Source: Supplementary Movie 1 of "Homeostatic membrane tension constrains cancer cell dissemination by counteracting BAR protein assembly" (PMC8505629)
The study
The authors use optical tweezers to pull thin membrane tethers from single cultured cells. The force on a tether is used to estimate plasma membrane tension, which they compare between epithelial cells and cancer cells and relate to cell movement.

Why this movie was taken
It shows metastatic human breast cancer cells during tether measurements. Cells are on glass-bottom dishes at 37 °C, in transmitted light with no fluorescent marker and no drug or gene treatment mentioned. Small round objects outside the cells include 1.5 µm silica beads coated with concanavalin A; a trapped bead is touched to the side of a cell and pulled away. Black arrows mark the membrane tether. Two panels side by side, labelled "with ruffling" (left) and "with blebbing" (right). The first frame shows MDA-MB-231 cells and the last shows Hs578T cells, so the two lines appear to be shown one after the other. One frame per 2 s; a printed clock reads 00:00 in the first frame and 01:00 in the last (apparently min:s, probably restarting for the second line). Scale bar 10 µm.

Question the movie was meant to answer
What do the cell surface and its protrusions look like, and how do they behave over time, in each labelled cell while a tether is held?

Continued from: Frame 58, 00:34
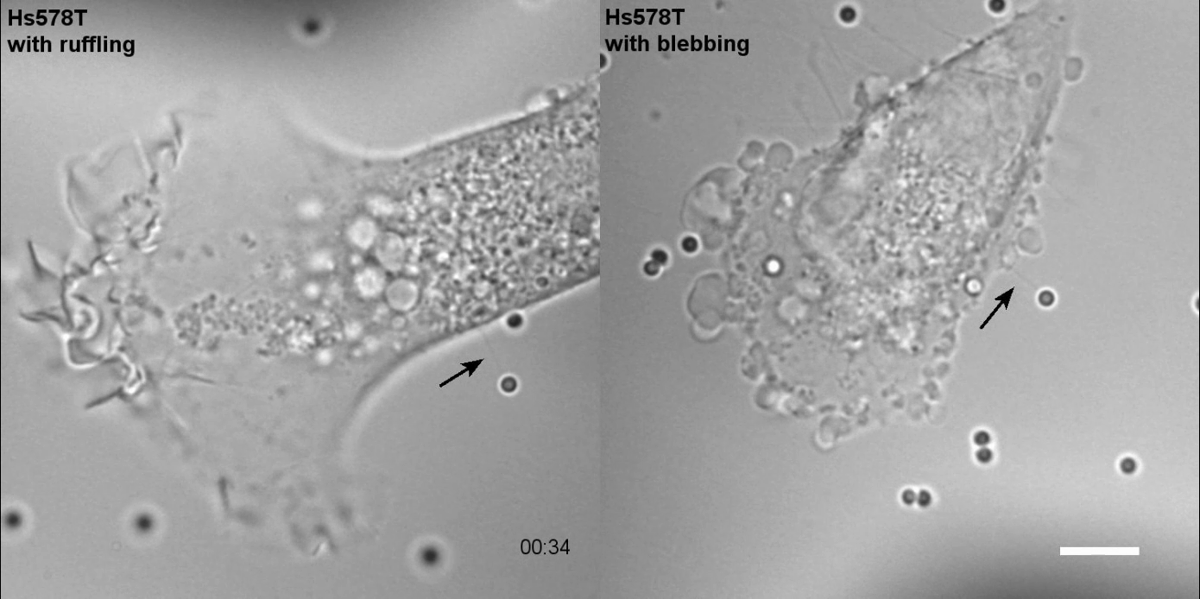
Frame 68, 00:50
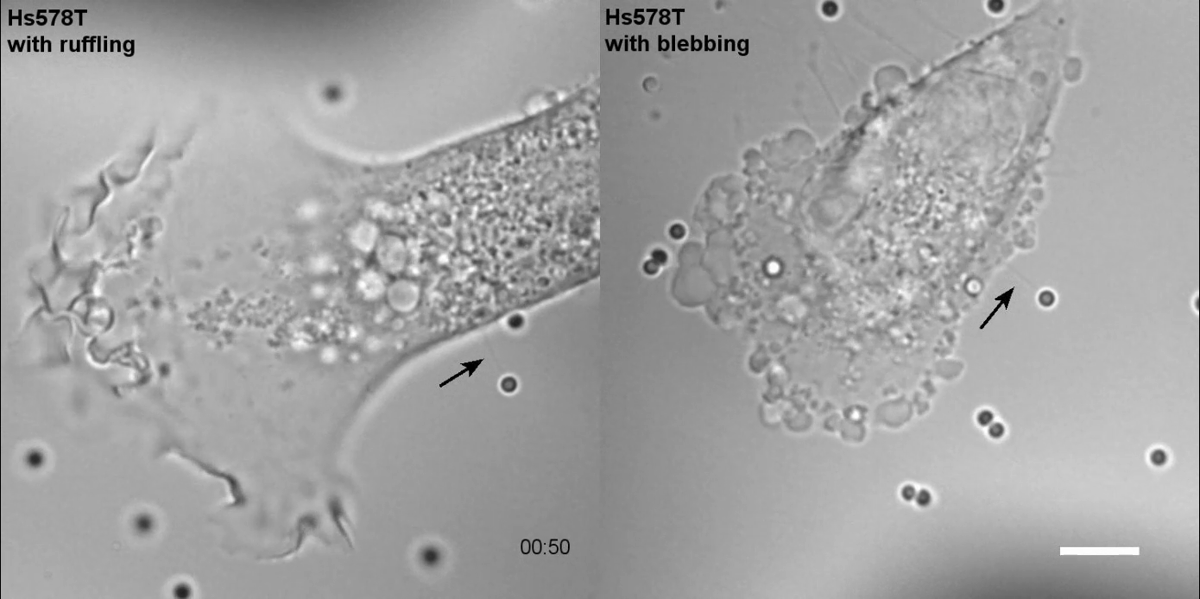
The ruffling cell folds its recently spread sheets back into ridges and extends ruffling along the margin. At the corner where a thin sheet spread earlier, its edge draws in by a few micrometres and stands up as wavy ridges by 00:46, probably because poorly adhered membrane is lifted and carried rearward by actin flow. Toward the side corner, a short fold lengthens from about 4–5 to 11 µm, and a thin, scalloped sheet spreads at the corner itself. Among the far folds, the ring carried in earlier moves farther inward and rounds up to about 4 µm across by 00:42. Its persistence keeps a macropinocytic cup plausible, but the ring stays joined to the folds, so sealing is unproven.

The blebbing cell fills the gap between its two large corner blebs as they shrink. One new bleb rises between them from about 00:34 and spans the gap by 00:42; another bulges out from 00:44 to about 5–6 µm by 00:50. Others swell at the adjoining corner and beside the nucleus, while the bleb near the tether shrinks. Local cortical failure and repair probably continue side by side. Both trapped beads hold.

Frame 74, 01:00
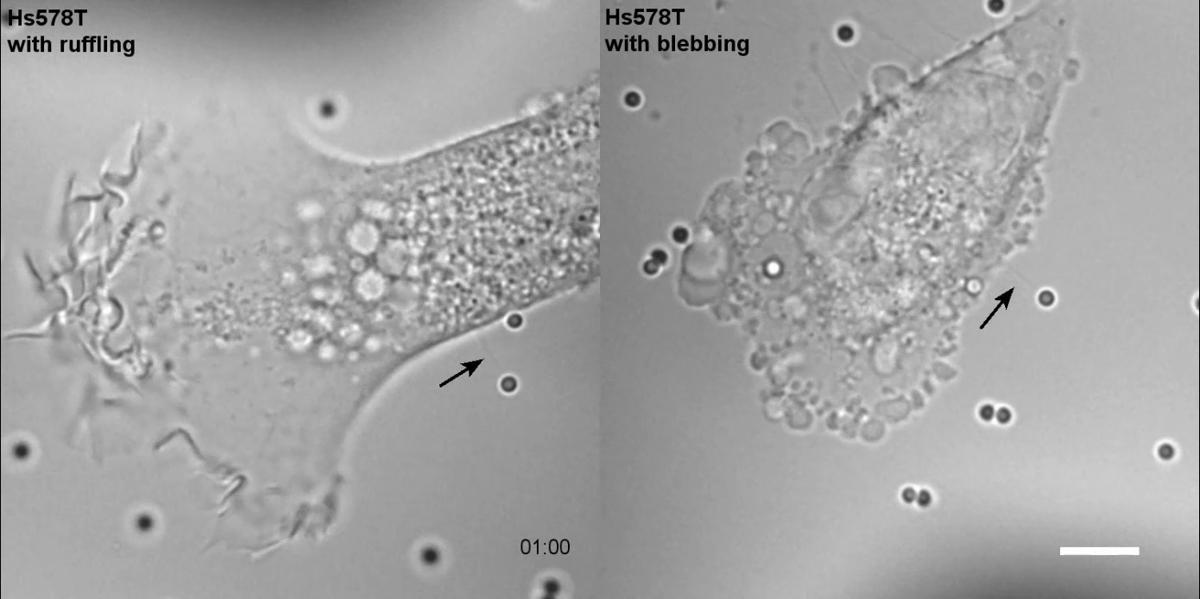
The ruffling cell keeps its ring among the far folds rather than sealing or opening it. The round outline, about 4 µm across, persists at 01:00, having travelled roughly 7 µm inward since 00:18. Its rearward side now shows more strongly than its front, where it still meets the folds. A long-lived ring carried inward fits an unsealed macropinocytic cup, or a curl of membrane riding retrograde flow. Beside it, the margin sends out a thin projection that reaches about 3 µm farther by 00:58, either a folded sheet seen edge-on or an actin-bundled spike. The long fold toward the side corner kinks and frays into several ridges, probably as actin-driven lifting becomes uneven along it.

The blebbing cell inflates one bleb upon another at its corner. A small lobe on the shoulder of the existing bleb at 00:50 swells to about 5 µm by 00:56, and together they cover roughly 6 by 9 µm by 00:58. The curved contour between them is probably the border of these overlapping lobes. Blebs at the broad end stay mostly small.

Both trapped beads hold, so within this minute each Hs578T cell, like its MDA-MB-231 counterpart, keeps its protrusion type. Images alone cannot show whether tether force changed.

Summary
These breast cancer cells remodel their surface in two ways. Where actin polymerises against weakly adhered membrane, it probably pushes out sheets that fold into ruffles. Where membrane loses its cortex or its attachment to it, pressure probably inflates a bleb, which shrinks as actomyosin reassembles beneath.

In the MDA-MB-231 ruffling cell, ridges travelled inward at roughly 0.15–0.2 µm per second while thin new sheets appeared beyond them, one reaching 2–3 µm past the old folds by about 00:46 before lifting into a ridge by 00:56. Its blebbing counterpart ran a full bleb cycle on one flank: swelling from 00:06 to 00:10, shrunken by 00:22. Another ran beside the nucleus from 00:38 to 00:56. Blebs kept replacing one another at its broad end, with no net advance.

After the cut to Hs578T, the ruffling cell's rim curled into loops by 00:18, and the larger persisted as a ring carried about 7 µm inward by 01:00. In the blebbing cell, two large corner blebs shrank as new ones filled the gap between them, ending with two overlapping lobes covering about 6 by 9 µm at 00:58. Both blebbing cells change abruptly between 00:04 and 00:06; time may be missing there, and the MDA-MB-231 cell also shifts focus. Trapped beads held position throughout.

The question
The movie answers the question clearly for these four cells over one minute each. Ruffling cells have a broad, thin end edged by folded sheets that extend, curl and withdraw, with largely smooth flanks (MDA-MB-231 00:00, 00:22, 01:00; Hs578T 00:18, 01:00). Blebbing cells carry rounded blebs at the broad end and along the flanks, inflating within seconds and often shrinking more slowly (MDA-MB-231 00:00–00:04, 00:06–00:22, 00:38–00:58; Hs578T 00:00–00:04, 00:34–00:58). Each cell kept its protrusion type while its tether was held. With one cell per condition, the movie cannot show how typical this is. It shows no tether force, and barely resolved tethers leave membrane tension unanswered.

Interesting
First, neighbouring blebs run out of phase: in MDA-MB-231, one inflates at 00:58 as another shrinks, close to where a third has just collapsed. Local cortex strength and attachment may set bleb timing, or pressure may even out too slowly to synchronise blebs, as proposed for melanoma cells (PMC3989058). I am moderately confident that control is local. Imaging labelled actin, myosin and ezrin, then locally ablating cortex and watching blebs near and far, would test this.

Second, ruffles in the MDA-MB-231 cell flow inward steadily while the margin makes new sheets. Weak coupling of actin to adhesions would let polymerisation be spent on retrograde flow. Confidence is moderate for the flow and low for its cause. Actin speckle imaging with labelled paxillin, on surfaces of different adhesiveness, would test it.

Third, in the Hs578T ruffling cell a ring of membrane persists from 00:18 to 01:00 and moves inward, while pale vacuoles lie behind the lamella. The ring may be an unsealed macropinocytic cup and the vacuoles earlier macropinosomes, but no sealing is seen, and flowing ruffles and swollen endolysosomes would look similar. Confidence is low. Fluorescent dextran pulse-chase, with and without the macropinocytosis inhibitor EIPA, plus a lysosomal marker, would test their origin.

